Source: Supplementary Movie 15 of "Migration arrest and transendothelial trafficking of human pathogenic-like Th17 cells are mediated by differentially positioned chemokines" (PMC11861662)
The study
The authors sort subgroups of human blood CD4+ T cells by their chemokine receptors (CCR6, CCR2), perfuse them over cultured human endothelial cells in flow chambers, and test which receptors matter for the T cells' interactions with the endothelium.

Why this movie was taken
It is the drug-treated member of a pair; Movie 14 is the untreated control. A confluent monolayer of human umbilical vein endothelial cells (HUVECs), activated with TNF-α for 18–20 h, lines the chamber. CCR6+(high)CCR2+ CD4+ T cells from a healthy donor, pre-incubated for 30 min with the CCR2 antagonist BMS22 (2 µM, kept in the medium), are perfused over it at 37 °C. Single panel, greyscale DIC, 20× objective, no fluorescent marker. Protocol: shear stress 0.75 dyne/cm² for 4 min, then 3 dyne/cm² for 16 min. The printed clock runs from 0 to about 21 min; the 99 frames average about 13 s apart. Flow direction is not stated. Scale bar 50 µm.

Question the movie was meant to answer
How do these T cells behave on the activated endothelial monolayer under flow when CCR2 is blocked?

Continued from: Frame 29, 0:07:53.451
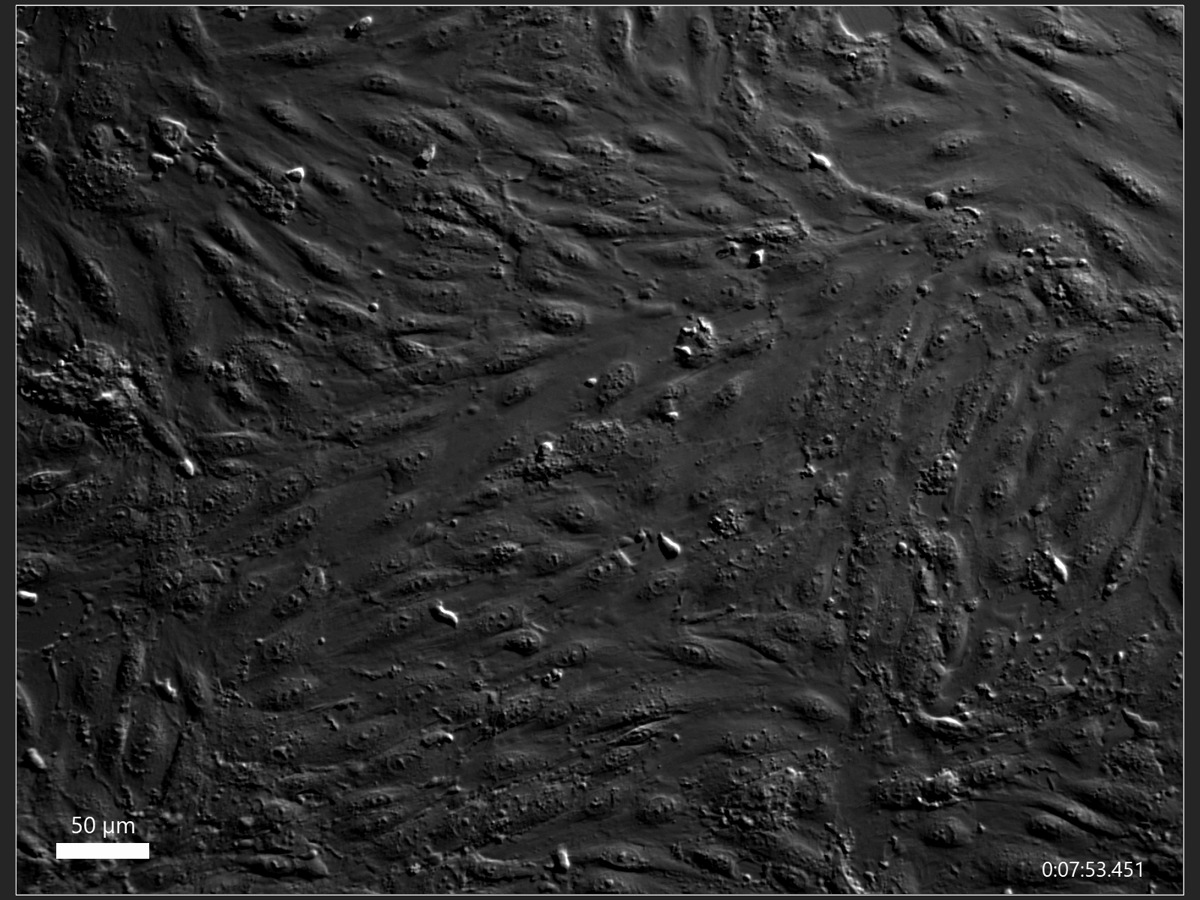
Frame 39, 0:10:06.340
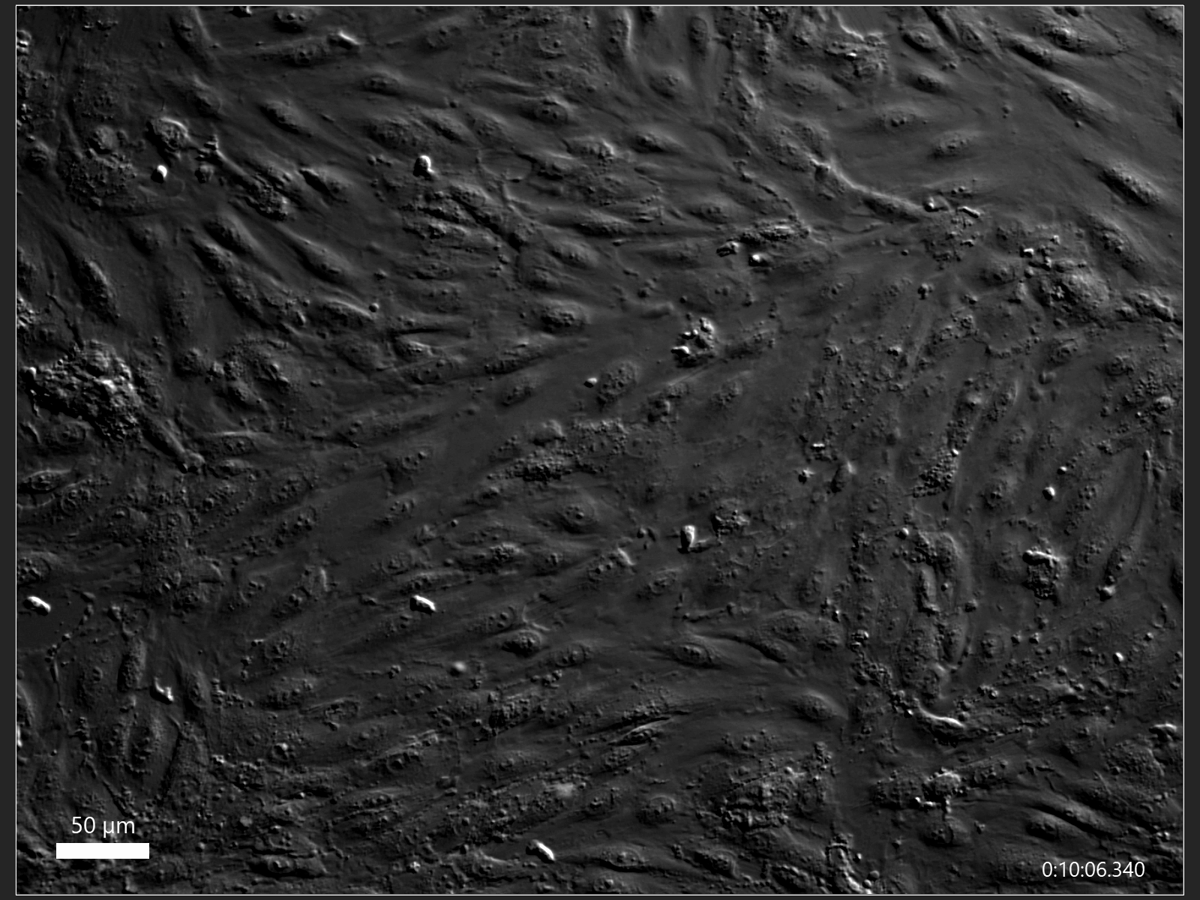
T cells continue to leave the luminal surface one after another, which makes transendothelial migration with CCR2 blocked the likely reading. A cell in the upper-left half loses its bright rim between 473 and 514 s and is a low outline against an endothelial nucleus by 566 s. The former oblique rod near the top shrinks from about 514 s, its bright part giving way to a flat lobe by 606 s, and the upper-right cell starts the same change at 580 s. The cell at the tip of the left-hand endothelial ridge also dims from about 540 s. The S-shaped cell stays bright throughout, so defocus fits poorly. Flattening on top cannot be fully excluded.

The teardrop-shaped crawler shows that the change can reverse. It loses part of its bright rim from 527 to 593 s while a low lobe appears on it, but it stays in place and is fully bright and upright again at 606 s. It may have pushed a protrusion into the sheet and withdrawn it, or simply spread and contracted.

Other T cells keep crawling: the S-shaped cell shortens and moves about 13 µm (roughly 6 µm/min), while the left-edge cell moves about 9 µm nearly the opposite way. A small bright body holds on the right-hand endothelium from about 540 s; it may be a late arrival or a fragment.

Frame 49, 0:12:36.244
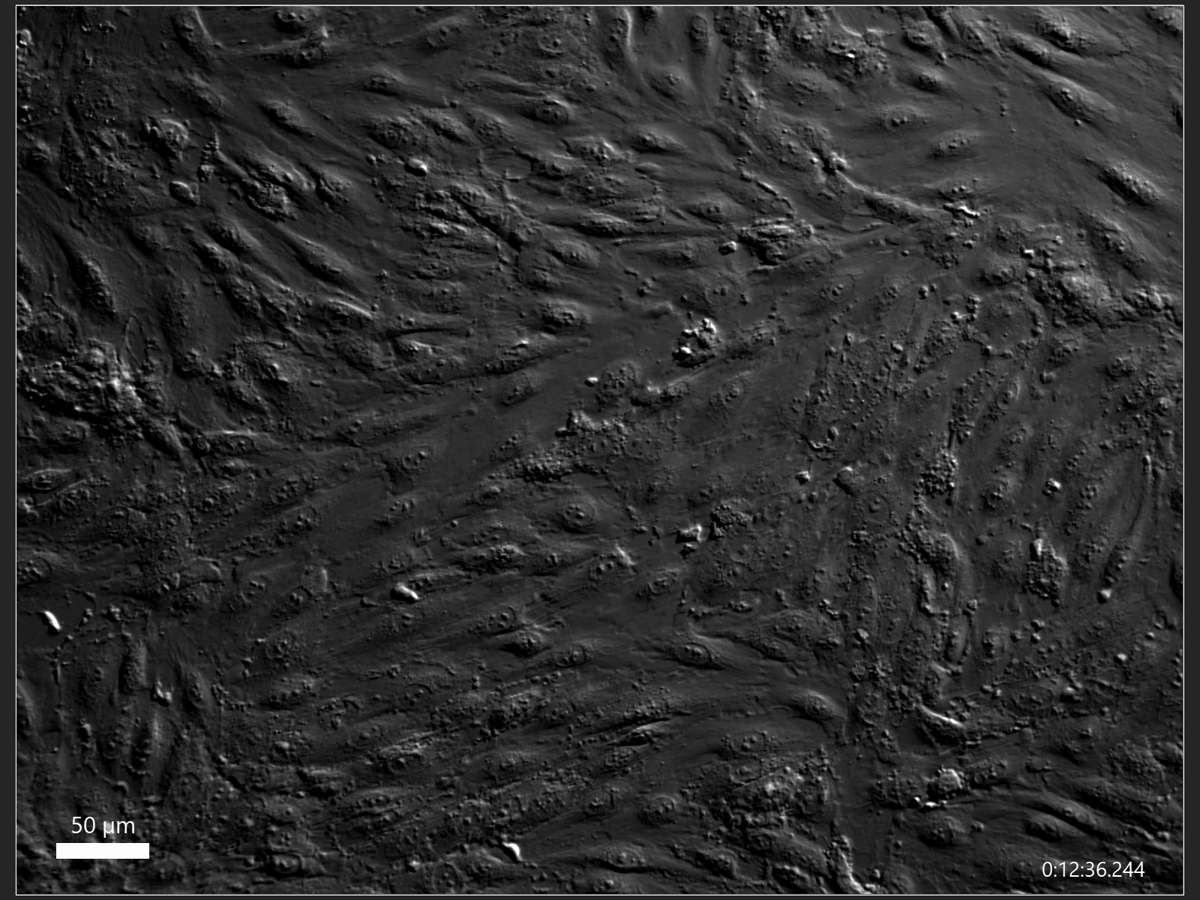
The clearest single transendothelial migration so far, with CCR2 blocked, comes from an upper-left T cell. It stays compact and bright through 633 s, broadens by 646 s, and by 674-690 s is a low, stretched outline that can still be followed to 756 s, about 15 µm from its starting place. Because it remains traceable, detachment is ruled out for this cell. Probably it squeezed through a junction, then moved beneath the sheet, although thin spreading on top remains possible in DIC.

Cells that had already sunk behave in the same way. The mid-monolayer body, low since about 540 s, glides about 17 µm along the granular endothelial cell and changes from compact to lobed. The former rod near the top shifts as a low body, and the upper-right cell completes its change to a flat, elongated outline by about 690 s. A flat outline that travels is a living T cell, so these bodies are not dead remnants, and several T cells now probably migrate on the abluminal side.

Luminal crawling continues: the formerly S-shaped cell moves about 11 µm, the left-edge cell a similar distance nearly the opposite way, and the bottom cell about 17 µm (7 µm/min). The central former teardrop stays bright and irregular, and the cell near the top barely moves.

The endothelium also remodels: the left blebbed cluster loses relief and a thin outline appears beside it, perhaps a spreading endothelial edge.

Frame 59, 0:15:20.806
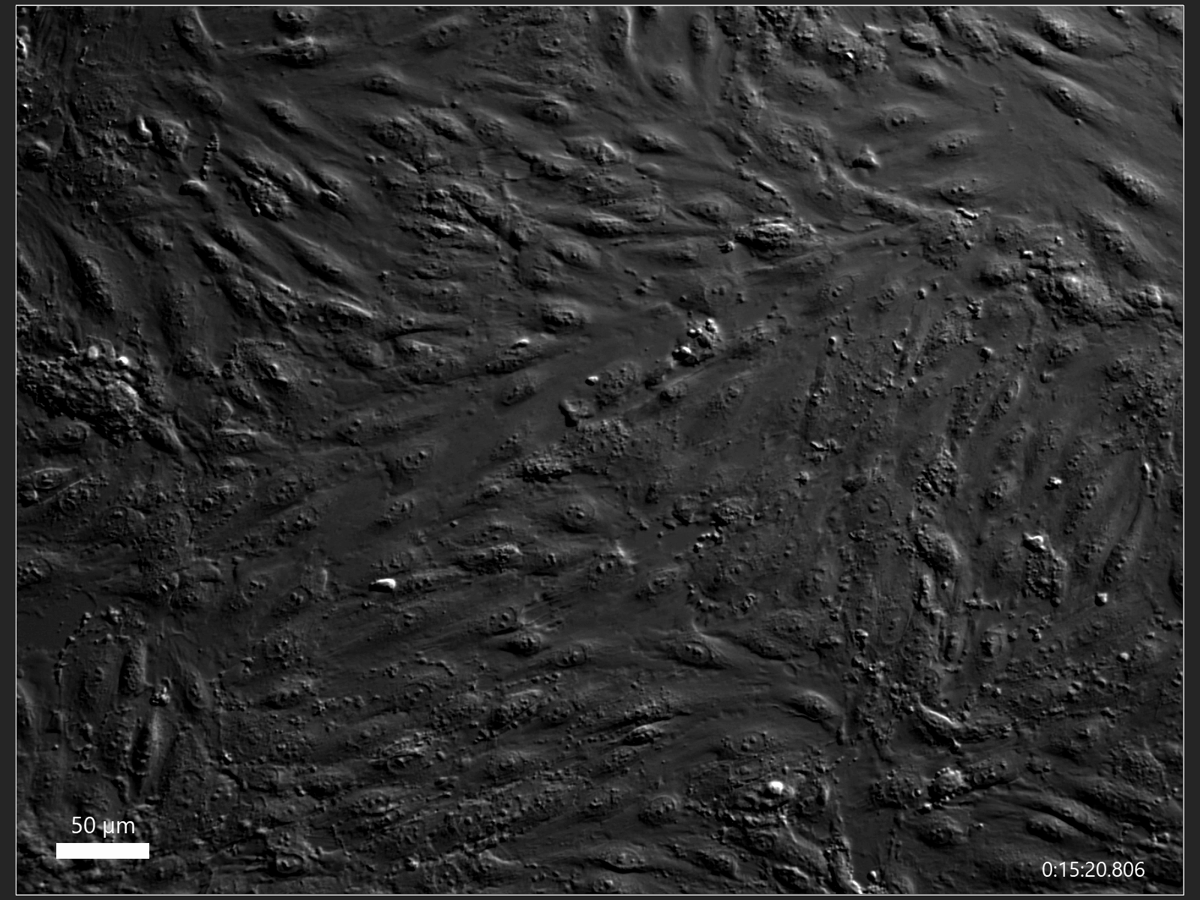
Two more T cells probably enter the endothelium while another is lost to the flow, so the remaining luminal cells leave by both routes. The central former teardrop sinks between 772 and 871 s: a smooth, low lobe grows beside it as its bright part shrinks to nothing, and the low body then shifts slightly. The cell near the top, bright until about 822 s, becomes a flat outline by 920 s. The bottom cell shortens step by step from 789 to 854 s against an endothelial margin and leaves only a small remnant at 887 s, which fits gradual entry, though no moving outline proves it. The left-edge crawler behaves differently: a long rod at 789 s, compact at 806 s and gone at 822 s, it sat on an unusually smooth patch that is probably bare of endothelium, so detachment is the better explanation.

The endothelium opens right beside the sinking central cell. From about 822 s a smooth patch appears between retracting, beaded edges and widens through 920 s. Retraction of injured cells, pulling by the T cell or both could cause it, and the movie does not separate them.

The low upper-left cell stays traceable as a flattened, hooked outline. The formerly S-shaped cell extends into a rod and crawls about 12 µm, near 5 µm/min. A bright body holds on the lower blebbed cluster from about 806 s, perhaps a new arrival or an endothelial bleb.

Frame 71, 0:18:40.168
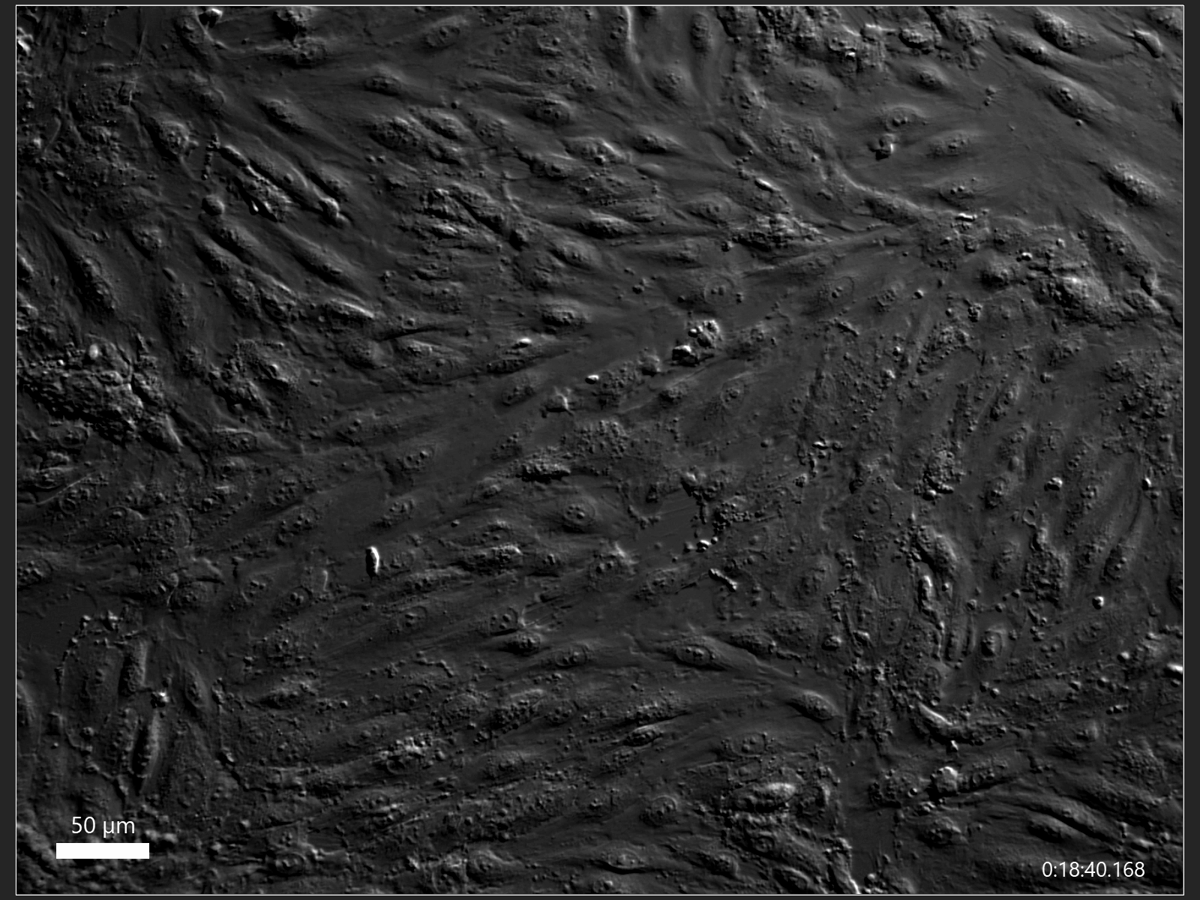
The endothelium is losing continuity while the T cells on and probably below it stay motile. The central gap widens to about 40 µm across, its edges drawn into beads and strands and scratch-like lines showing on the exposed surface, and a second gap opens just below it by 954 s. Gaps of this kind fit contraction and retraction of TNF-α-activated or injured endothelial cells; T cell traffic might contribute, since the first opened where one was sinking, but that is a guess.

Several T cells persist as low outlines. The upper-left low cell drops its hooked shape, shifts about 13 µm and rounds up without regaining a bright rim. A second low body, next to it on the flank of an endothelial nucleus, crawls about 20 µm between 921 and 1120 s, near 6 µm/min, and the low mid-monolayer cell shifts roughly 9 µm. Staying low even when compact favours a position beneath the endothelium over thin spreading on top.

On the luminal side, the formerly S-shaped cell shortens, is compact by 1054 s, then re-extends roughly at right angles to its earlier axis, advancing about 14 µm (4 µm/min). It has probably built a new actin-rich front, so CCR2 blockade spares repolarization and turning.

The bright body on the lower blebbed cluster disappears between 954 and 987 s. I see no clear wave of new captures.

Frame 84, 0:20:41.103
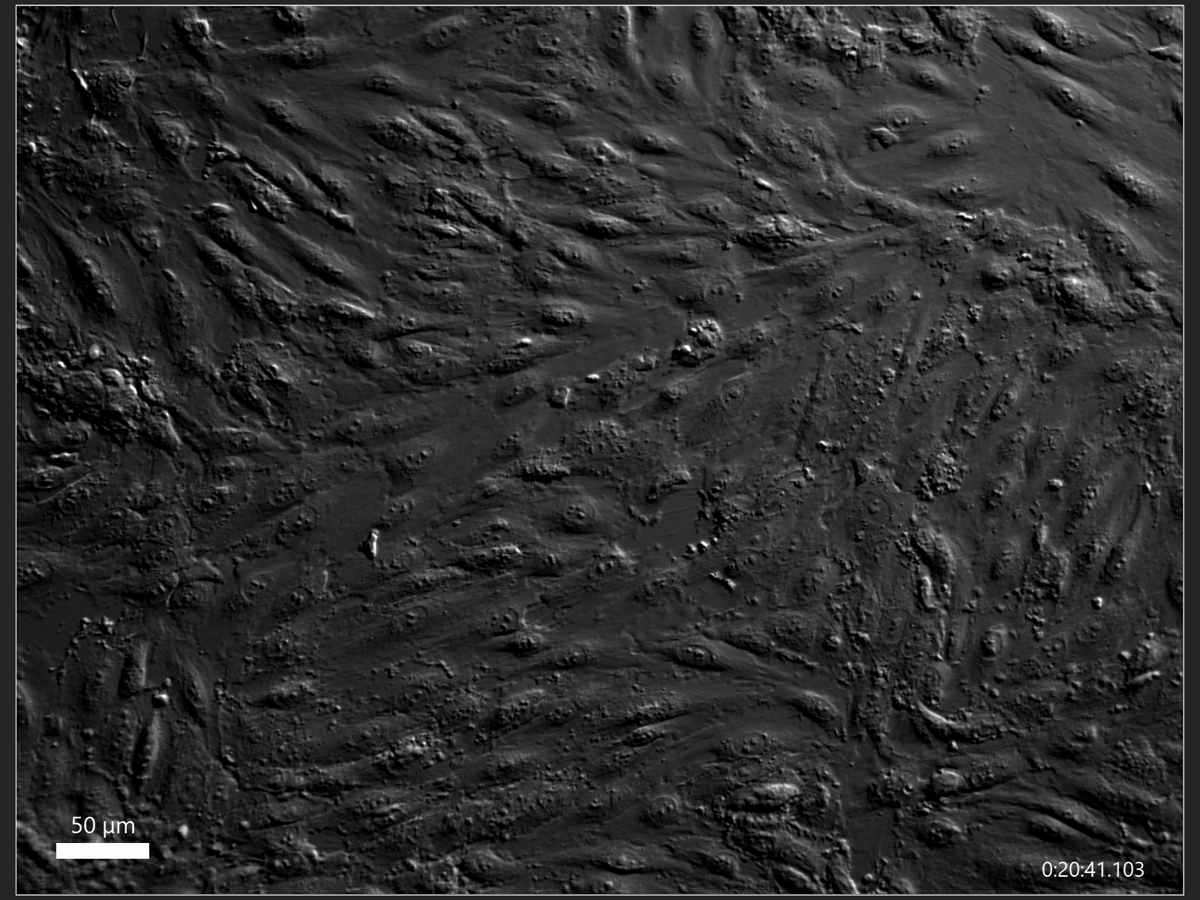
Late in the run, a few T cells are still active at what should be 3 dyne/cm², so CCR2 blockade has spared motility. The formerly S-shaped luminal cell goes from rod to broad-fronted wedge, compacts, then stretches again, netting about 9 µm (4-5 µm/min). That cycle fits repeated actin-driven protrusion and rear retraction on integrin contacts.

The upper-left low cell re-elongates almost in place, still without a full bright rim, so it is alive and probably beneath the sheet. The low mid-monolayer cell rounds up, and the low body descended from the cell near the top keeps moving away from where it sank. The low body at the left-hand ridge tip flattens further.

The endothelium keeps breaking and partly mending. Near the upper-left corner the sheet splits between about 1161 and 1179 s: its edge recoils into a thin, bright ridge and bares a smooth patch. Opening within seconds suggests that contractile tension tore or released a weakened junction. The lower of the two central gaps narrows as its margin spreads back, while the upper one stays open. The left cluster swells into larger lobes, probably blebbing of injured cells.

Overall, arrest, polarization and crawling proceed, and transmigration of several cells is likely. Any reduction by BMS22 must be judged against the control.

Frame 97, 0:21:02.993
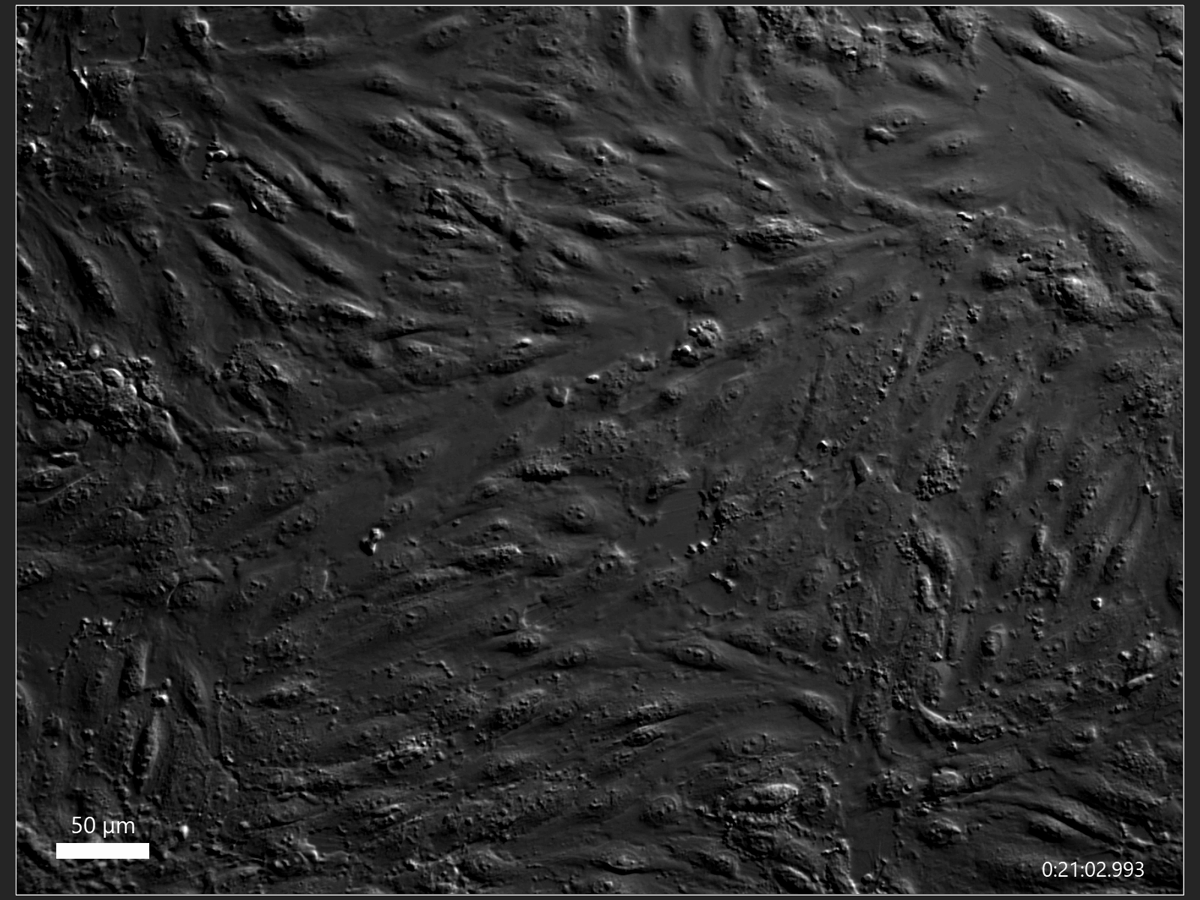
The most easily followed T cells keep remodelling in the final part of the run, so protrusion and contraction continue with CCR2 blocked. Between 1241 and 1258 s the bright luminal crawler draws in its narrow end and becomes shorter and two-lobed, staying in place. This is probably actomyosin contraction within its crawling cycle, and its bright relief gives no sign of entry into the sheet. The low upper-left cell flattens and sends out a thin process to one side, which confirms it is alive and fits its probable position beneath the endothelium, though DIC cannot prove depth.

Over the last 5 s, sampled about every half second, both hold their new shapes and I see no T cell rolling or newly arresting. Slow rolling should show at this spacing, so capture seems to be scarce now; too few incoming cells or high shear could explain that as well as BMS22. The endothelial gaps and the blebbed left cluster are essentially unchanged over these seconds.

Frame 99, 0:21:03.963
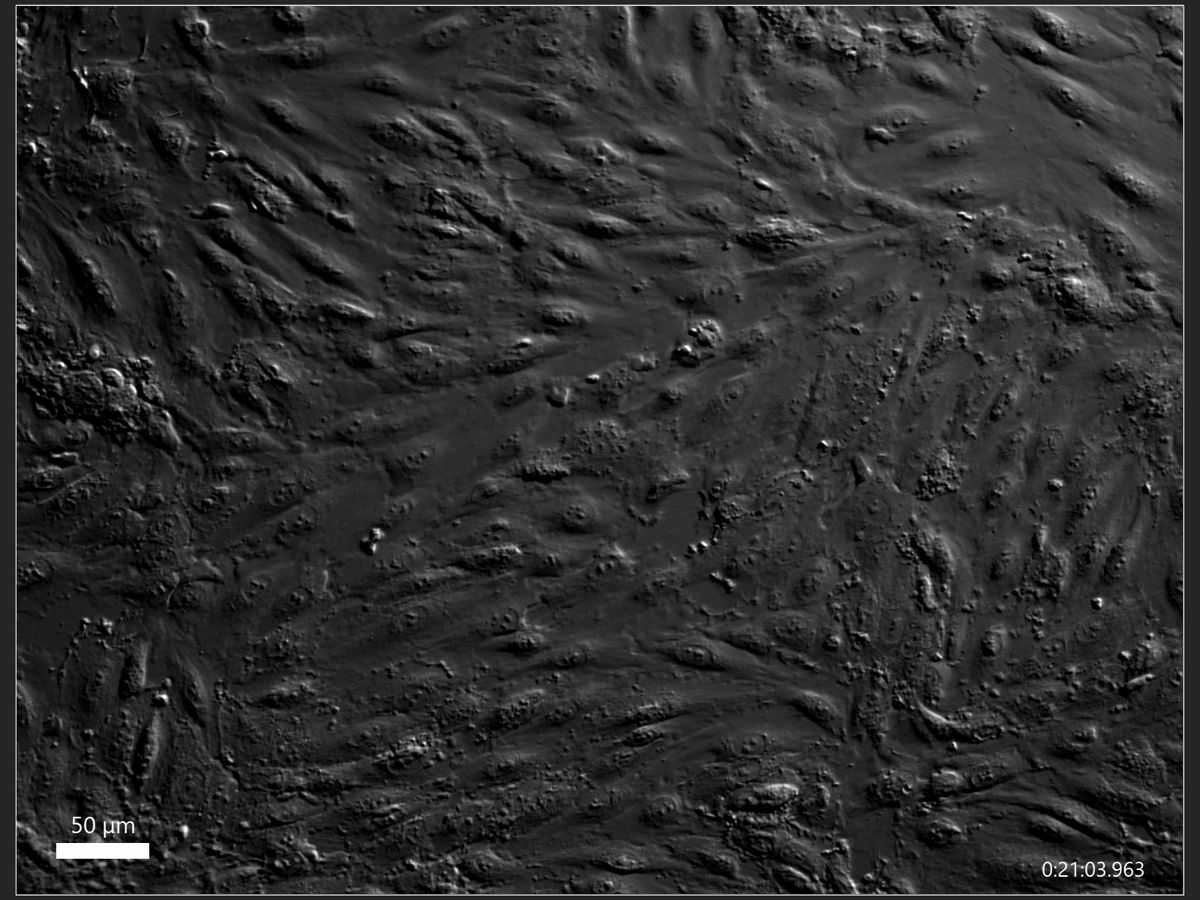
The T cells did not visibly change over this one second, and that is expected from their pace. A cell crawling at 4-5 µm/min covers less than 0.1 µm in that time, too little to resolve here, so stillness does not mean that actin-driven motility has stopped. The bright two-lobed crawler and the low upper-left cell with its thin process keep their shapes, and neither detaches under what should be 3 dyne/cm². Their adhesions, probably integrin-based, therefore still hold with CCR2 blocked.

No T cell is seen rolling or newly arresting. This says little about how many cells are arriving, because at this shear a free cell near the wall would probably travel about a millimetre per second and could cross the field between frames.

The endothelium and its blebbed clusters also stay put.

